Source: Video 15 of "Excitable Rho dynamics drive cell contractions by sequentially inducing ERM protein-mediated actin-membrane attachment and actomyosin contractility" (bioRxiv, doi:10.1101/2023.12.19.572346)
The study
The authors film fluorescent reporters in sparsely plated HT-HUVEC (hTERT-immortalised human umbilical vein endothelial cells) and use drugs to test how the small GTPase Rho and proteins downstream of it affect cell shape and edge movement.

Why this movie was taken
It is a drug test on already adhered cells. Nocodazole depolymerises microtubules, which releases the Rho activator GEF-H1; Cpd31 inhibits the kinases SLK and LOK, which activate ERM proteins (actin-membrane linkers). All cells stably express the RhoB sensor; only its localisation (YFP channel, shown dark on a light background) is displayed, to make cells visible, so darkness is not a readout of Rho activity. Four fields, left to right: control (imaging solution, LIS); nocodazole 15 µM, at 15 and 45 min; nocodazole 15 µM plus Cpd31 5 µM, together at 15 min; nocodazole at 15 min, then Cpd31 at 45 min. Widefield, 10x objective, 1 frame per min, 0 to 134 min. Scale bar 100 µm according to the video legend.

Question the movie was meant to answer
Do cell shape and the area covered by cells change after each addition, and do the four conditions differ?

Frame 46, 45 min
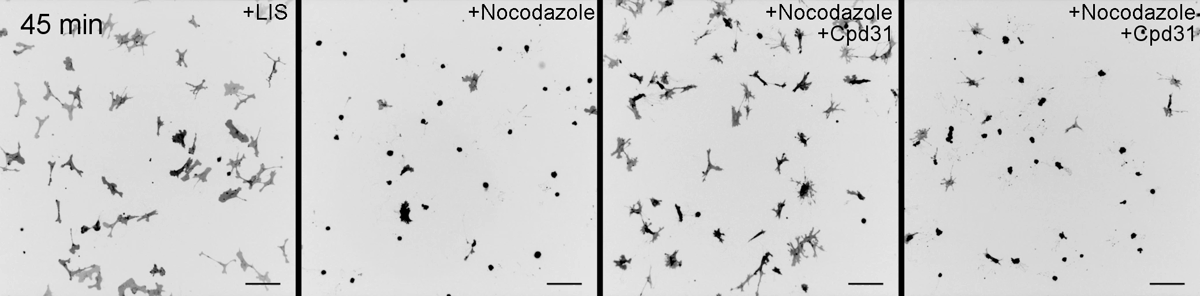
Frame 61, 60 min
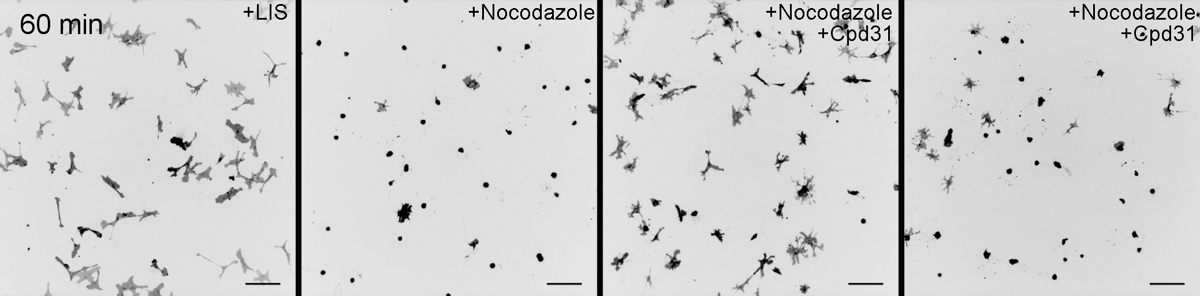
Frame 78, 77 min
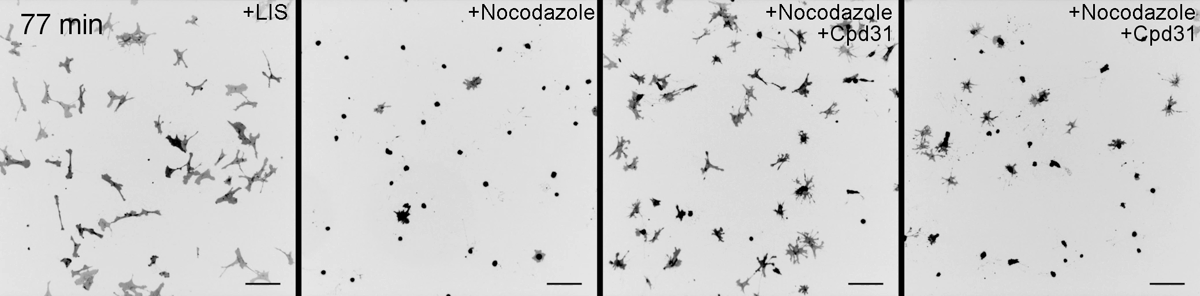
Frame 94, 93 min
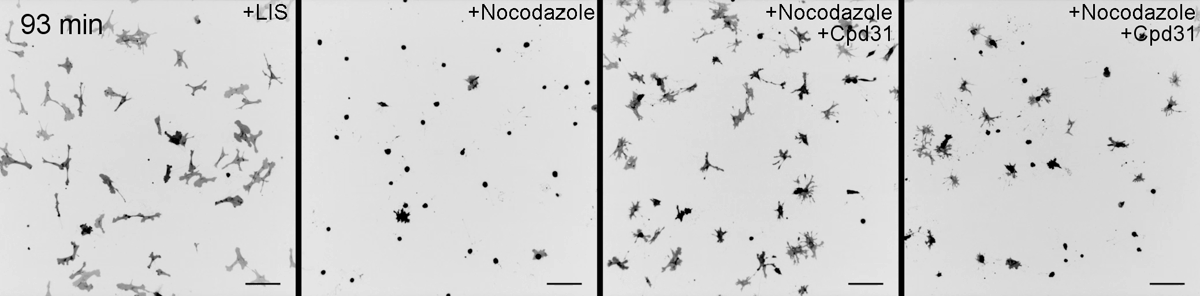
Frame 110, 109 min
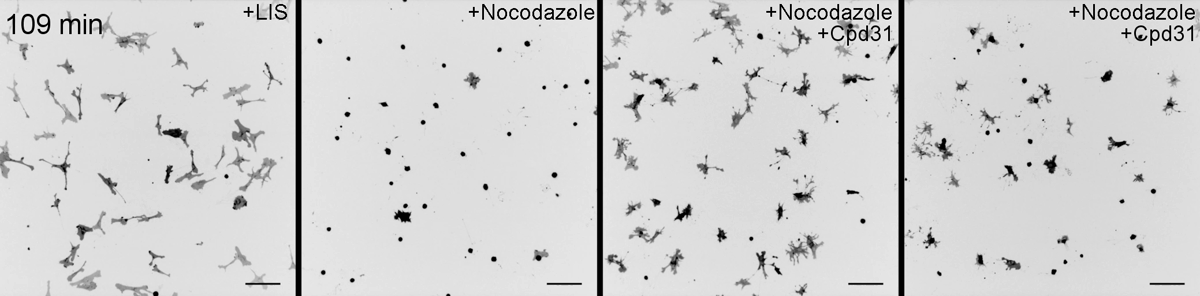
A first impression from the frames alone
A resistant star that stayed put under nocodazole starts to crawl after Cpd31. Seen: this cell keeps nearly the same position from baseline to 45 min. From roughly frame 58 its body moves steadily to one side while its arms remodel, and it ends about one body width away. A nearby small fragment and old fibre remnants barely move, so stage drift is unlikely. The notes treat resisters as static survivors and score only area. Inference: Cpd31 may restore net displacement without microtubules, perhaps because weaker membrane-cortex linkage lets one side win. The cell moves toward beaded remnants left by a collapsed neighbour, so guidance by old adhesive tracks is also possible. This is one cell, and late spontaneous motility remains possible.

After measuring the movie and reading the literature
One drug-resistant cell creeps after a second drug
One of six tracked blood-vessel cells that kept their shape under a microtubule-destroying drug crept about 45 micrometres in a nearly straight line after a second drug was added, but as a group these cells did not speed up, so the second drug cannot be credited or ruled out.

The question was whether a cell that survived nocodazole without collapsing starts to crawl because SLK/LOK were inhibited. The tests that would settle it, Cpd31 alone, nuclear tracking over many fields and tubulin staining of this cell, cannot be run on this movie.

What is seen: the pale stellate cell stays within about 2 px of its start from 0 to 45 min, then moves left and slightly down at about 0.53 µm/min, ending some 45 µm away. Nearby fixed debris shifts 0.3 px or less, and the result does not depend on threshold. The first reader put onset near frame 58; fits give 46-55. Old tethers shorten, new left arms appear and a right tail trails, which looks like locomotion more than recoil.

What is untested or unsupported is the cause. This is 1 of 6 tracked resisters. The six do not move faster after Cpd31 as a group (paired p=0.56). The cell was equally still before any drug, so no motility was restored. The nocodazole-only field has just three uncollapsed cells, one of which collapses late; none moved more than 3 px, but three cells cannot decide (p=0.26).

Several measurements go against my preferred reading of ordinary intermittent motility. I first counted 6 of 15 control cells with a similar quiet spell followed by a run. With centroid jumps over 2.5 px excluded, only 1 of 9 remains, and the corresponding count with both drugs together falls from 4 of 22 to 2 of 19. At least one rejected control hit is a merger of two cells, although the filter also removes real runners that detach tails. The target has the straightest track of 46 and starts within ten minutes of Cpd31. A seventh resister, which could not be tracked, also appears to shift and leave beads after 45 min. The cell was, however, chosen after the fact.

Guidance by the neighbour's remnants is weak: the heading is 20 degrees below left, the clear beads lie at 49-89 degrees. Its own old arms lie nearer the path.

The source reports blebbing and covered area here, not displacement. Its published version says Cpd31-treated cells remain motile. Restored displacement of nocodazole-treated HUVECs by blocking a Rho effector is in print for ROCK (PMC2808253); reduced ERM function lowered persistence in zebrafish (PMC2994655). What is left as new is SLK/LOK in that role, on one cell.

My judgement: a correctly seen single event. Ordinary motility is slightly favoured and a Cpd31 effect is neither shown nor excluded.

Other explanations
1. Cpd31 released this cell by weakening tethers or retraction (about 33%). For: onset within about 10 min, tether shortening, neighbours respread, possible movement of the seventh resister. Against: no group speed-up (p=0.56); resisters against nocodazole-only p=0.26, 0.39 without the target; no Cpd31-alone field.
2. Guidance by the neighbour's remnants (about 5%). Heading is 20 degrees below left; clear beads lie at 49-89 degrees, 21-32 px away, and one very faint speck at 19 degrees. Its own old left and lower-left arms also lie near the path. Untested.
3. Elastic recoil after tether loss (about 5%). Tether loss fits the timing, but near constant speed for about 80 min with new arms and a tail does not.
4. Drift, focus or threshold artefact (under 2%): debris and threshold checks exclude it.

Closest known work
Nearest: PMC2808253 (opened). In nocodazole-treated HUVECs the ROCK inhibitor Y-27632 increased net displacement over 5 h by reducing turning, not by raising speed. Same: HUVEC, nocodazole, a Rho effector blocked, more displacement. Different: ROCK instead of SLK/LOK, inhibitor not added after collapse, population data. Left as new: only SLK/LOK in place of ROCK, and that rests on one cell.
PMC11378911 (opened): published source; Cpd31-treated cells remain motile; late Cpd31 increases spreading; no displacement after nocodazole in the passages read.
PMC2994655 (opened): reduced ERM function in zebrafish mesendoderm lowers persistence and net speed, the opposite direction.
PMC8257581 (abstract only): cells alter their substrate and later paths reflect it; relevant to the footprint rival.

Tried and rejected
Stage drift; threshold or arm-only shift; repeated frames; group speed-up of resisters (p=0.56); heading to the main remnants. My own earlier claim that quiet-then-run behaviour is common in control cells (6 of 15) is withdrawn: 5 of the 6 hits fail a 2.5 px jump limit, leaving 1 of 9 clean tracks. That filter also drops genuine runners that detach tails (a control cell in a check does so), so the true rate lies somewhere between. Two movers in the nocodazole+Cpd31 field shed fragments or arms, inflating their shift.

